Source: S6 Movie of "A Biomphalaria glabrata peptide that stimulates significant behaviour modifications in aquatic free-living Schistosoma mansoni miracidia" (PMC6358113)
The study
The authors collect water conditioned by the freshwater snail Biomphalaria glabrata, the parasite's intermediate host, separate it into fractions, identify peptides in it by mass spectrometry, and test synthetic versions on free-swimming miracidia.

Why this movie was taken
It is one of the tests of a single synthetic peptide, P12 (13 residues), here at 7.42 µM, as labelled in the frames. About 30 wild-type miracidia (Puerto Rican strain, about 2 h after hatching) swim in spring water in a Petri dish; 2 µl of test solution is added to the central area. Single view, inverted light microscope, no fluorescent marker; miracidia are the small dark bodies. The method gives a field of 2.5 × 1.875 mm, 25 frames per second and 1 min recordings before and after addition; the caption says after addition, played at 4x speed. No clock or scale bar is visible in the frames supplied. The blurred purplish spot near the centre is not identified for this movie.

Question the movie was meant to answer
How do miracidia swim, and how are they distributed in the field of view, after P12 is added?

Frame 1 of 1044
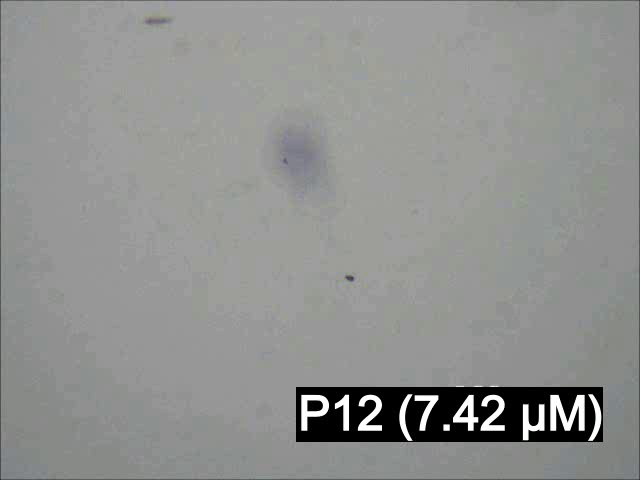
Miracidia are the ciliated, non-feeding larvae that hatch from *Schistosoma* eggs; with no gut, each runs on stored glycogen while it searches for a *Biomphalaria* snail [PMC5080760]. Cilia on the epidermal plates drive the larva forward, body-wall muscles bend and shorten it to steer, and sensory endings, many around the anterior apical papilla, feed a small neural mass. In other work, snail-conditioned water makes miracidia swim more slowly, turn more and stay longer in view [PMC9589101], and turn-back responses to host molecules are reported [PMC5080760]. This experiment asks whether one snail-derived peptide, P12, is enough to change swimming in that way, either by altering speed and turning or by holding larvae in the dosed area.

The larvae are not gathered here. The caption describes the movie as after addition, but nothing in this view shows whether P12 has reached the water. Of about 30 in the dish, one slender, straight body near the field's edge, roughly 0.1 mm long by the stated field width, fits an extended miracidium. The small, compact dark body nearer the centre could be a contracted or end-on larva, or debris; movement will decide. The blurred spot cannot be taken as a map of the peptide. A single frame shows neither speed nor turning, so this sparse distribution is only a starting point.

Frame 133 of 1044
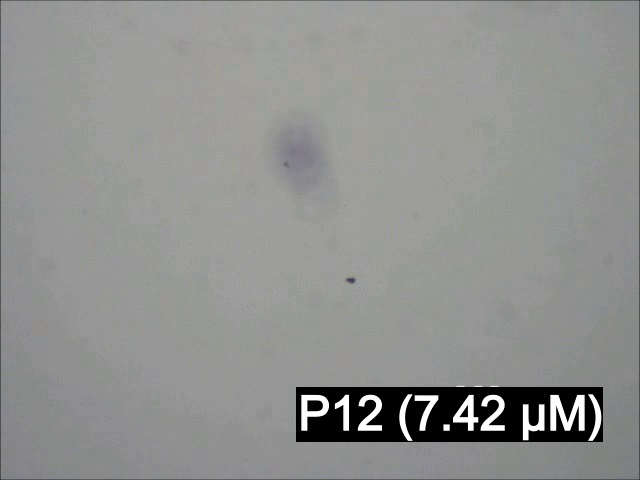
The miracidia are cruising fast and straight through the central field without staying, which is the search swimming of larvae that have met no reason to turn. Over about 21 s of real time the field is empty most of the time, and larvae pass singly about half a dozen times, each gone within a second or so. Two crossings can be followed: each larva advances about 0.7 mm in a third of a second along a nearly straight line, roughly 2.2 mm/s. Their bodies are extended, about 0.11 mm long and hardly bent, as expected when cilia drive the larva and body-wall muscles are steering little. The straight body seen at the start has left by the next view, so it was one of these swimmers.

No larva lingers, so nothing is holding them here. Whether the passing larvae are different animals or a few that return cannot be told.

The compact dark body and the speck beside the blurred spot barely shift in all this time, so both are probably debris in nearly still water, although an inactive larva is not excluded.

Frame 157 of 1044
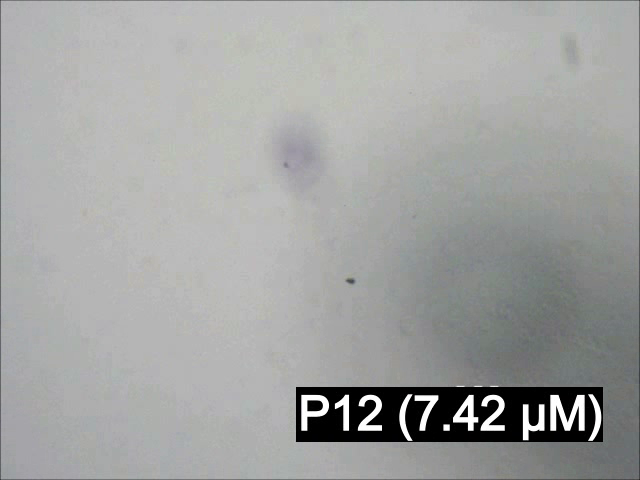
P12 is probably about to be delivered: a large, diffuse shadow spreads over one side of the field and the background brightens, as expected if a pipette tip held above the dish is blocking part of the light. It is far too big and blurred to be larvae or the peptide itself. The crossings so far are therefore best read as baseline swimming, although the caption describes the movie as after addition.

Miracidia keep crossing as single, extended bodies on straight courses. One passes the blurred spot and leaves within a second. Another crosses the width of the field beneath the incoming shadow at about 2.3 mm/s, passing close to the compact dark body without turning. A blurred larva then appears near the far edge. None lingers or bends visibly, so the shadow itself does not stop or turn them. The compact body stays put, further favouring debris.

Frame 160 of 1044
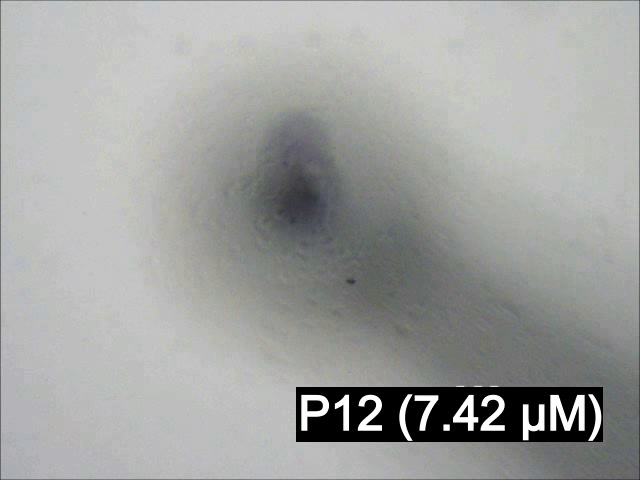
P12 is being brought to the centre but has probably not entered the water: the diffuse shadow has become a tapered shaft whose dark end comes down beside the blurred spot, then over it. This strengthens the pipette reading. The spot looks distorted under the tip, yet the compact dark body beneath stays sharp and in place, so the water has not been pushed and the tip is probably still above it.

One miracidium, probably the blurred larva near the far edge, advances about 0.5 mm along that edge as a slender, now sharply focused body, its long axis close to its path, and is then gone. That fits fast, straight ciliary swimming rather than turning. It stayed well away from the tip, so it is best read as baseline behaviour.

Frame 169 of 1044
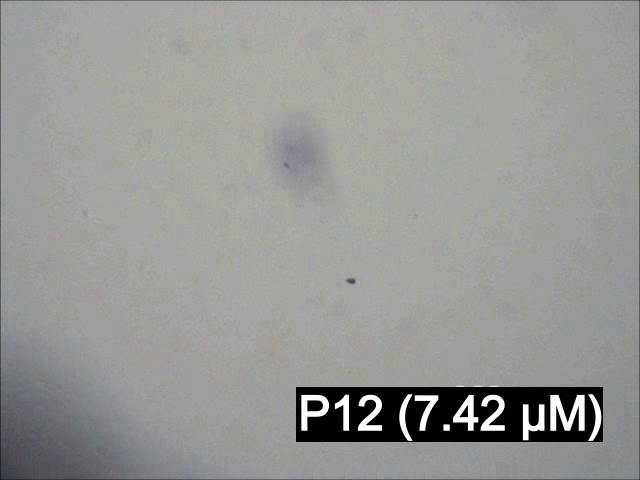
P12 is probably hanging from the pipette as a drop and has not yet been released. The shaft now ends in a bright disc with a dark rim, as expected if a drop bends the light like a lens. The disc moves across the field, then withdraws toward one side. The compact dark body and the small speck do not move at all, so the water was not touched or stirred and the larvae have still met no peptide from this pipette.

No miracidium is recognisable during this pass, so neither attraction nor avoidance can be judged, and larvae under the shadow could be hidden.

The blurred spot is displaced and doubled under the drop, then returns unchanged, while the sharp debris is unaffected. An out-of-focus mark on the dish would do this when the lighting is bent, so the spot is probably such a mark and not the peptide.

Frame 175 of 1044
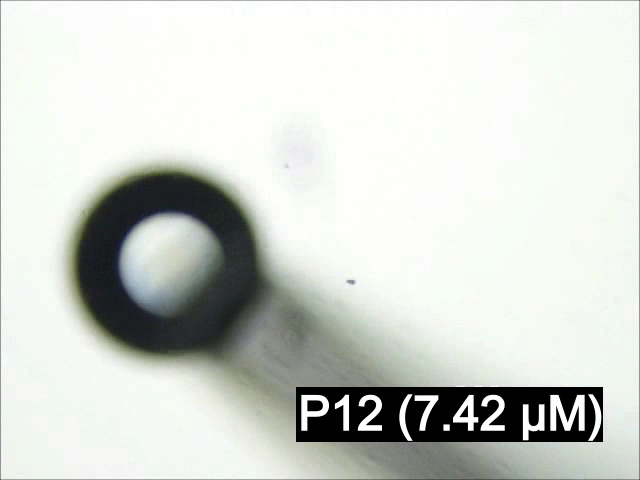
P12 dosing is still under way: the pipette comes back over the dish and moves across the field within about a second of real time. The dark ring, about 0.7 mm across with a bright core, sharpens as the tip nears the focal plane. It could be the tip's open mouth seen nearly end-on or a drop bending light. A sphere that size would hold only about 0.2 µl, so it is unlikely to be the whole 2 µl dose, and release itself is not visible.

No miracidium is recognisable, either near the tip or in open water. The small dark body still shows against the brighter background, so a larva in focus should too, unless hidden by the tip. There is therefore no sign yet of gathering or escape. That body and the speck by the blurred spot hold their places as the tip sweeps past, so the water has still not been visibly stirred.

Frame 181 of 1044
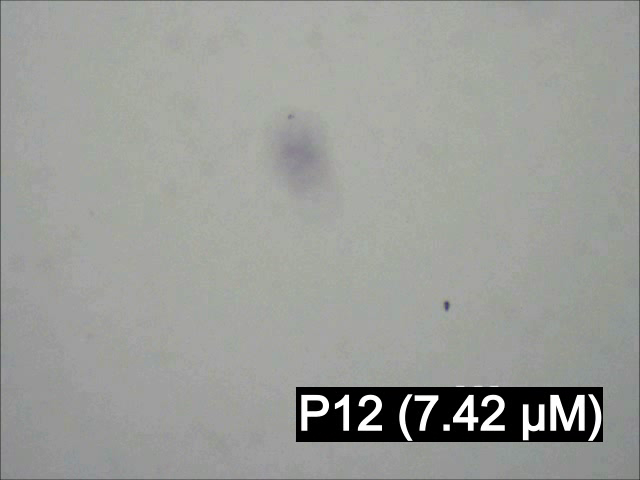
P12 has most likely now entered the water. Before the pipette withdraws, its tip shows nested rings inside a faint circle about 1.1 mm across, as expected if a drop or meniscus meets the surface, though release itself is still inferred. The water clearly moved, for the first time: the compact dark body is carried about 0.4 mm and turned by roughly a right angle, while the speck shifts away and then partly back. Both are nearly still once the tip has gone, so they were moved passively rather than swimming, and are loose in the water or only lightly resting. The same flow would stir the peptide into uneven patches far faster than diffusion. The blurred spot stays put, as expected for a mark outside the moving water.

No miracidium is recognisable after withdrawal, even once contrast recovers. With only a fraction of a second of real time elapsed, this shows neither repulsion nor failed attraction; useful post-exposure observation begins here.

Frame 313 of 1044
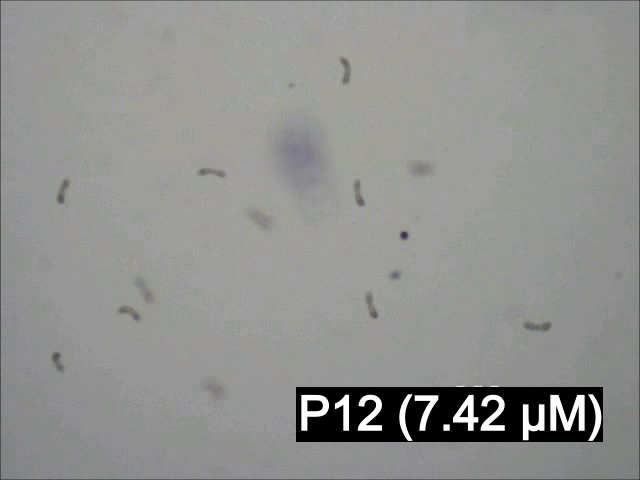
Miracidia are now collecting in the dosed area, and they do so by slowing and curling their paths. The first larva enters less than 2 s of real time after the pipette leaves; the field then holds about 3 larvae, later 5, 8 and finally 11 to 13 of the roughly 30, over about 20 s. One larva crosses part of the field at under 1 mm/s and slows to about 0.4 mm/s, against the roughly 2.2 mm/s of the earlier crossings. By about 11 s another is swimming round and round in a circle only some 0.2 mm across. Steady ciliary drive with the body held bent by its muscles would produce such a circle, and a circling larva goes nowhere, so each arrival adds to the group.

The bodies change as the paths do: nearly straight in the earlier crossings, they now bend through an arc of typically 30 degrees. The debris drifts only about 0.24 mm, so water is not sweeping the larvae in. They spread around the field and at several depths, without one focus, as a stirred, patchy peptide might produce. The disturbance of dosing could also contribute.

A new round, dark body beside the debris could be a larva seen end-on.

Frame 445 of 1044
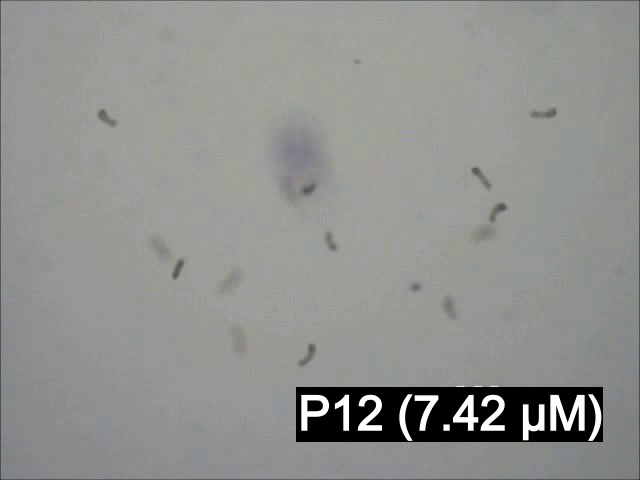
Miracidia are now being kept in the dosed area individually, each looping nearly in place. Several swim in closed circles about 0.2 mm across, roughly two body lengths, with the body curved along the loop. One, with few neighbours to confuse it, stays within a patch about 0.3 mm wide for some 9 s of real time, when a larva cruising as before would have left the field in about a second. About 11 to 14 of the roughly 30 are visible in each view over about 20 s, and the number holds mainly because looping larvae do not leave, not only because arrivals balance departures.

Their bodies are bent through a typical arc near 45 degrees, against under 10 degrees before dosing, so sustained one-sided muscle contraction while the cilia keep beating probably makes the circles. Speed along a loop cannot be read, since a larva could go round once or more between views. The drifting debris moves only about 0.1 mm, so flow from dosing has largely faded, which favours a behavioural response to P12, though this movie has no control addition.

The loops have different centres, so the larvae do not converge on one point. Close pairs separate, and blurred bodies circle at other depths. The round body beside the debris is gone by the next view, consistent with a larva seen end-on.

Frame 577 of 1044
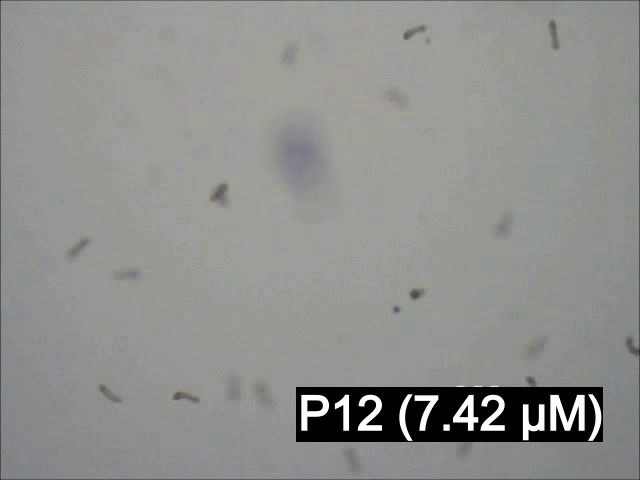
The miracidia remain concentrated in the dosed area, about 64 s of real time after dosing, and are still circling. Roughly 13 to 18 of the 30 are visible per view, slightly above the earlier plateau. Many individuals can be followed for several seconds without travelling more than a few tenths of a millimetre, so the group is maintained mainly by larvae that keep looping, with some exchange across the field margins.

Closed circles about 0.2 mm across persist in focus and, blurred, at other depths. Bodies are bent through a typical arc near 50 degrees, some into a hook, so muscle bending under continued ciliary drive still curls the paths and is probably the main way P12 retains the larvae. Close pairs form and break up within a few seconds, arguing against adhesion. The loops stay dispersed over the field, so the peptide probably no longer has a sharp central peak, if it ever did.

The compact debris drifts only about 0.1 mm, so bulk flow stays weak. The small speck jumps abruptly, perhaps pushed by a passing larva's ciliary current. A second dark body now near the debris is probably a larva seen end-on.

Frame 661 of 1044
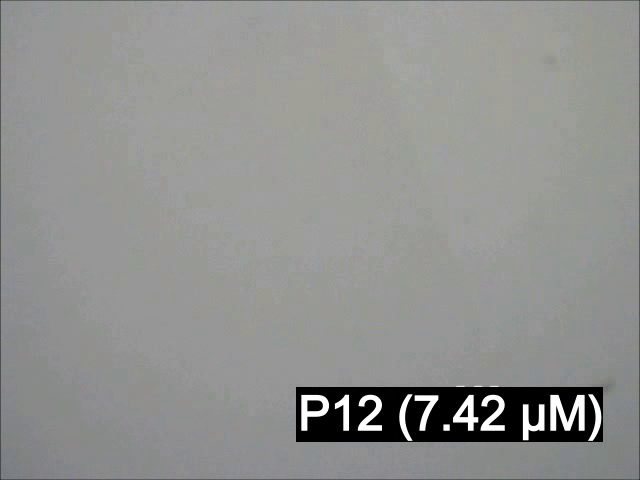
The miracidia are still concentrated and circling in the dosed area, and the sudden emptiness is not dispersal: the dish has been moved under the lens. About 15 to 19 swimming larvae fill the field at first. Then the blurred spot and the compact debris shift together by about 0.6 mm, the crowd slides out of view within about a second, and the next views hold none to three larvae.

The contrast supports local retention by P12, and the larvae themselves differ: inside the dosed area most bodies are bent, typically through about 50 degrees, while the few sharp larvae in the outer water are straight, like those that crossed before dosing. That fits muscle bending being switched on only where the peptide is. The nearby water is only glimpsed, and larvae at other depths could be missed.

The spot moved with the debris, as expected for a mark on the dish. The second dark body beside the debris has gone while the debris stayed, consistent with a larva. A faint oblique line enters as the dish moves outward and may be the edge of the water.

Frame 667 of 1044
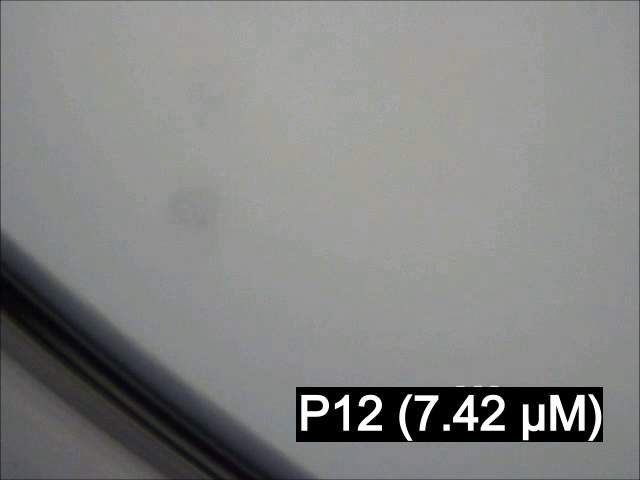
The miracidia cannot be judged from this stretch, because the view has probably moved past the water they swim in. The field slides outward until a dark, curved boundary enters, most likely the Petri dish wall, and no larva is recognisable beside it. The faint oblique line that appeared just before now lies on the inner side of the view and then leaves it. If it is the water's edge, the area beside the wall is only wetted or dry plastic, and its emptiness says little about P12 or about crowding at walls.

The one or two faint bodies of the last view have passed out of sight with the moving dish. The sparse, straight larvae seen just before remain the useful comparison with the 15 to 19 bent, circling larvae near the dose.

Two diffuse smudges, the clearer about 0.2 mm across, shift with the view and roughly keep their spacing, so they are probably marks on the dish rather than out-of-focus swimmers.

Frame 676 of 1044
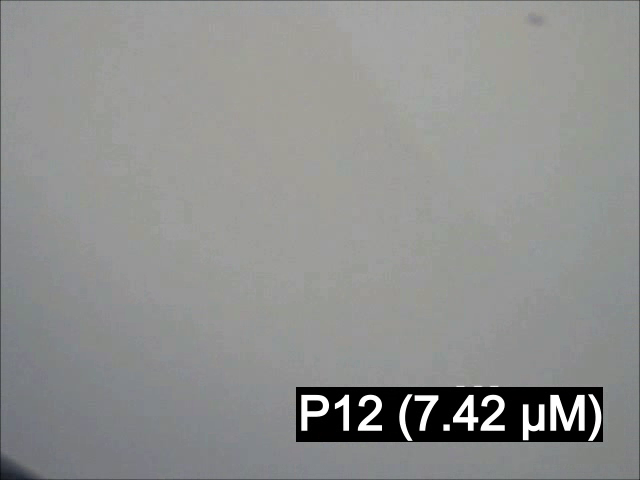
The miracidia are still out of view while the dish is moved along its wall, so this stretch adds little about P12. The view slides along the rim, then turns back inward until the wall has almost left and the faint line crosses the field again. No swimmer can be identified between the line and the wall, as expected if that strip holds no swimming depth of water. The sweep lasts only about 1.4 s of real time.

A small dark body, about 0.07 mm long, enters at the far margin in the last view, on the inner side of the line where water is expected. It could be a contracted or obliquely seen miracidium, or debris, and only independent movement would decide. The thin dark line at the rim keeps its place against the wall as the view shifts, so it is probably a scratch or fibre rather than a larva.

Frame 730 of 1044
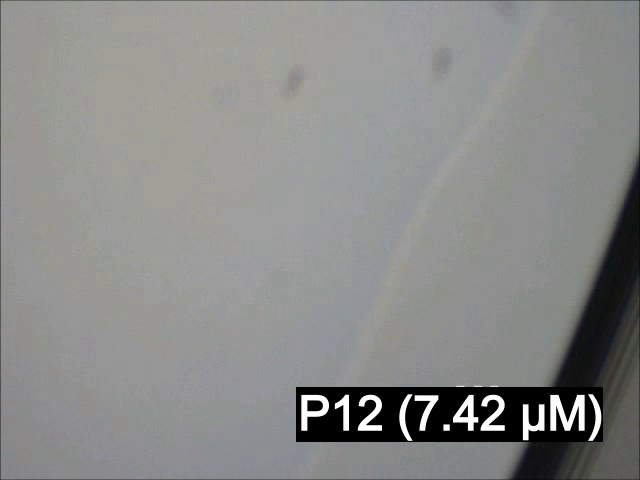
A few miracidia are swimming in the outer water, usually one to three per view with some empty stretches, against 15 to 19 near the P12 dose. They are not absent: this is somewhat more than the centre held at most moments before dosing, so a minority of the larvae are still outside the dosed area.

These larvae swim with straight, extended bodies, bent through only about 10 degrees, whereas the larvae near the dose were bent through about 50 and looping. That is the clearest local contrast so far, and fits P12 acting on steering where it is present rather than changing all larvae in the dish. Their paths cannot be read because the dish is moving, and the two or three blurred bodies at the end are probably larvae at another depth.

A pale, wavy line lies inside the dark wall, and every recognisable larva is on its inner side. Its irregular course suggests the edge of the water on the dish floor, with dry plastic beyond. Along this line too, no dense crowd is seen over roughly 9 s of real time.

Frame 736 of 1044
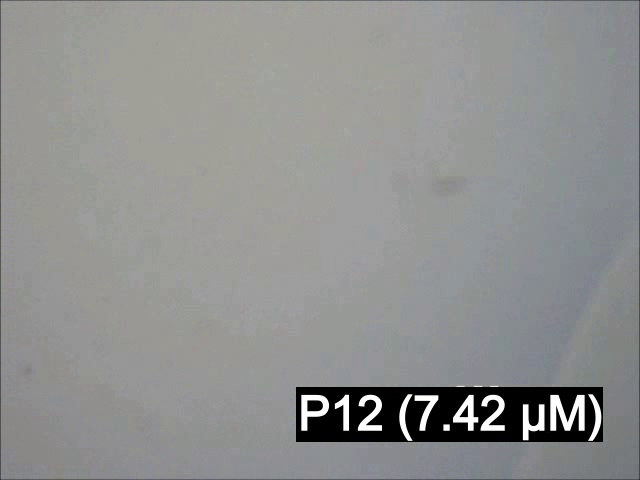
Miracidia remain few at the water's outer edge, with no sign of the crowding seen near the P12 dose. Two or three blurred larvae lie inside the pale line, then none, none, and finally one at a time, all within about a second of real time. The disappearance is probably due to the moving dish or a change in depth, since it is quicker than a swimming larva could leave the field.

No larva lies in the strip between the line and the dish wall, even when that strip is fully in view, which strengthens the reading that the line is the water's edge.

The last larva is elongated and points across the line, and the gap between them seems to widen. If it is the same animal in both views, it may be swimming inward by ciliary drive rather than clinging to the boundary, but the line is irregular and the dish is moving. A minute speck farther inward could be debris.

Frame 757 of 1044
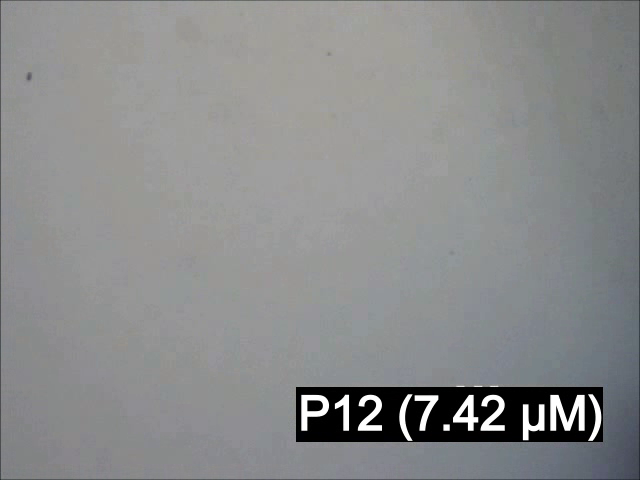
The outer water still holds only scattered miracidia, so the larvae remain far denser near the P12 dose than along the periphery. Over about 3.4 s of real time, as the dish moves and the water's edge leaves view, the blurred larva is lost. One and then two sharp, straight bodies about 0.1 mm long cross the view, and then there is no clear larva for about 2 s. With 15 to 19 of roughly 30 last counted near the dose, only about 11 to 15 would be left for all the remaining water, so mostly empty views are expected.

The two straight larvae fit forward ciliary swimming without the strong bending seen near the dose, as did the other sharp larvae out here. Dish movement hides their true speed and path, and fast panning could blur others out.

The last small dark body, about 0.04 mm long, is short for an extended miracidium; it is probably debris, or a larva seen nearly end-on. The finer specks are probably debris.

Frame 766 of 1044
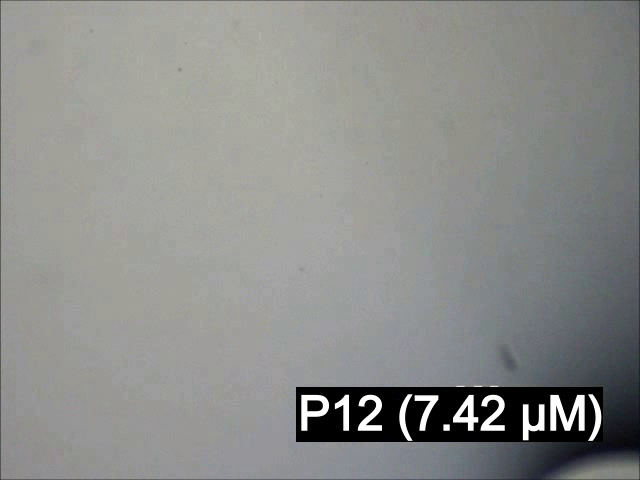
The outer water still holds at most one possible miracidium at a time, so the larvae remain much denser near the P12 dose. Over about 1.4 s of real time, a stretch of dish wall passes with no clear larva beside it. A round blurred body follows, then a sharp, dark, teardrop-shaped one about 0.08 mm long, then a blurred elongated one about 0.1 mm long. These could be one larva changing depth and posture or different objects, because the dish moves between views.

The teardrop is shorter, thicker at one end and darker than the swimming larvae. It could be a miracidium contracted or tilted by its body-wall muscles, or debris, and a single view cannot decide. It does not change the picture that clearly recognisable larvae out here are straight.

The elongated body is the best candidate for a larva, at another depth. It lies near a bright, rounded area with a dark margin, possibly an air bubble or curved water edge refracting light.

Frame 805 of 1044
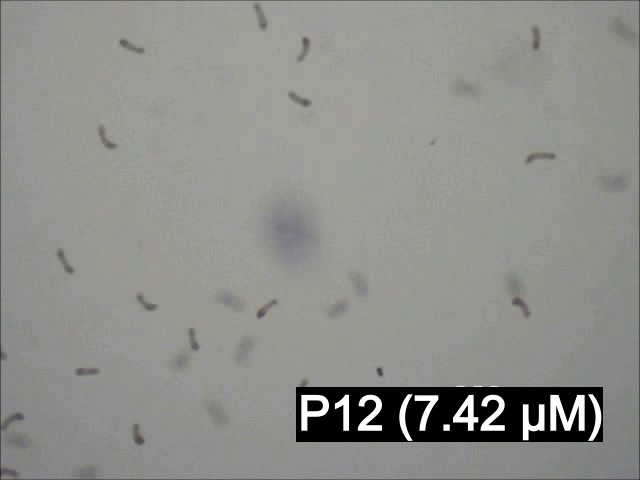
The miracidia are still concentrated near the P12 dose after about 23 s of real time out of view, and there are now more of them. As the dish is brought back, the outer water shows mostly specks, with one straight larva at a margin. Then within about a second the view goes from two or three bodies to a dozen and then to the full crowd, and the outward side of the first crowded view stays empty. That suggests a fairly abrupt edge to the occupied zone, as expected if larvae begin to turn and loop where the peptide rises, though the fast-moving dish makes this a brief impression.

In the last view about 17 sharp and 12 blurred bodies surround the same spot and debris, against 15 to 19 before the dish was moved. If each is a separate larva, nearly all of the roughly 30 are here, so gathering probably continued while the field was out of view. They differ in heading, many are curved or hooked, and they do not converge on one point. This fits retention by repeated turning better than homing on a peak, but without a control addition, P12's specific role remains an inference.

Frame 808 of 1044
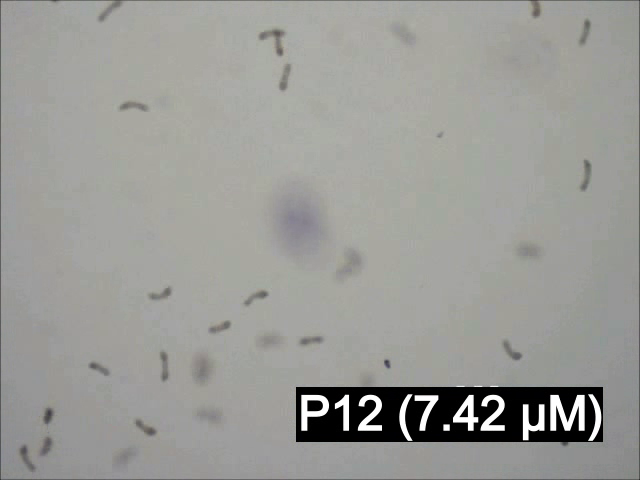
The miracidia are swimming actively but getting almost nowhere inside the dosed area. In about 0.5 s of real time nearly every heading changes, yet the larvae that can be matched between views advance only about 0.1 to 0.3 mm in each third of a second, where larvae before dosing covered about 0.7 mm in a straight line. The debris and blurred spot shift together by only about 0.05 mm, so the movement is the larvae's own. Curling round within the interval, slower swimming or both would give these short advances.

Bodies are bent in arcs, hooks and one S-shape, probably from uneven body-wall muscle contraction along their length. Near the field's far margin three larvae crowd together; one has since parted while two still touch or overlap, so contact is brief for at least that one.

About 20 sharp and 9 blurred bodies are visible, against 17 and 12 before. More sharp with fewer blurred fits larvae moving between depths better than reflections. They are denser on one side of the spot, perhaps because the peptide is patchy.

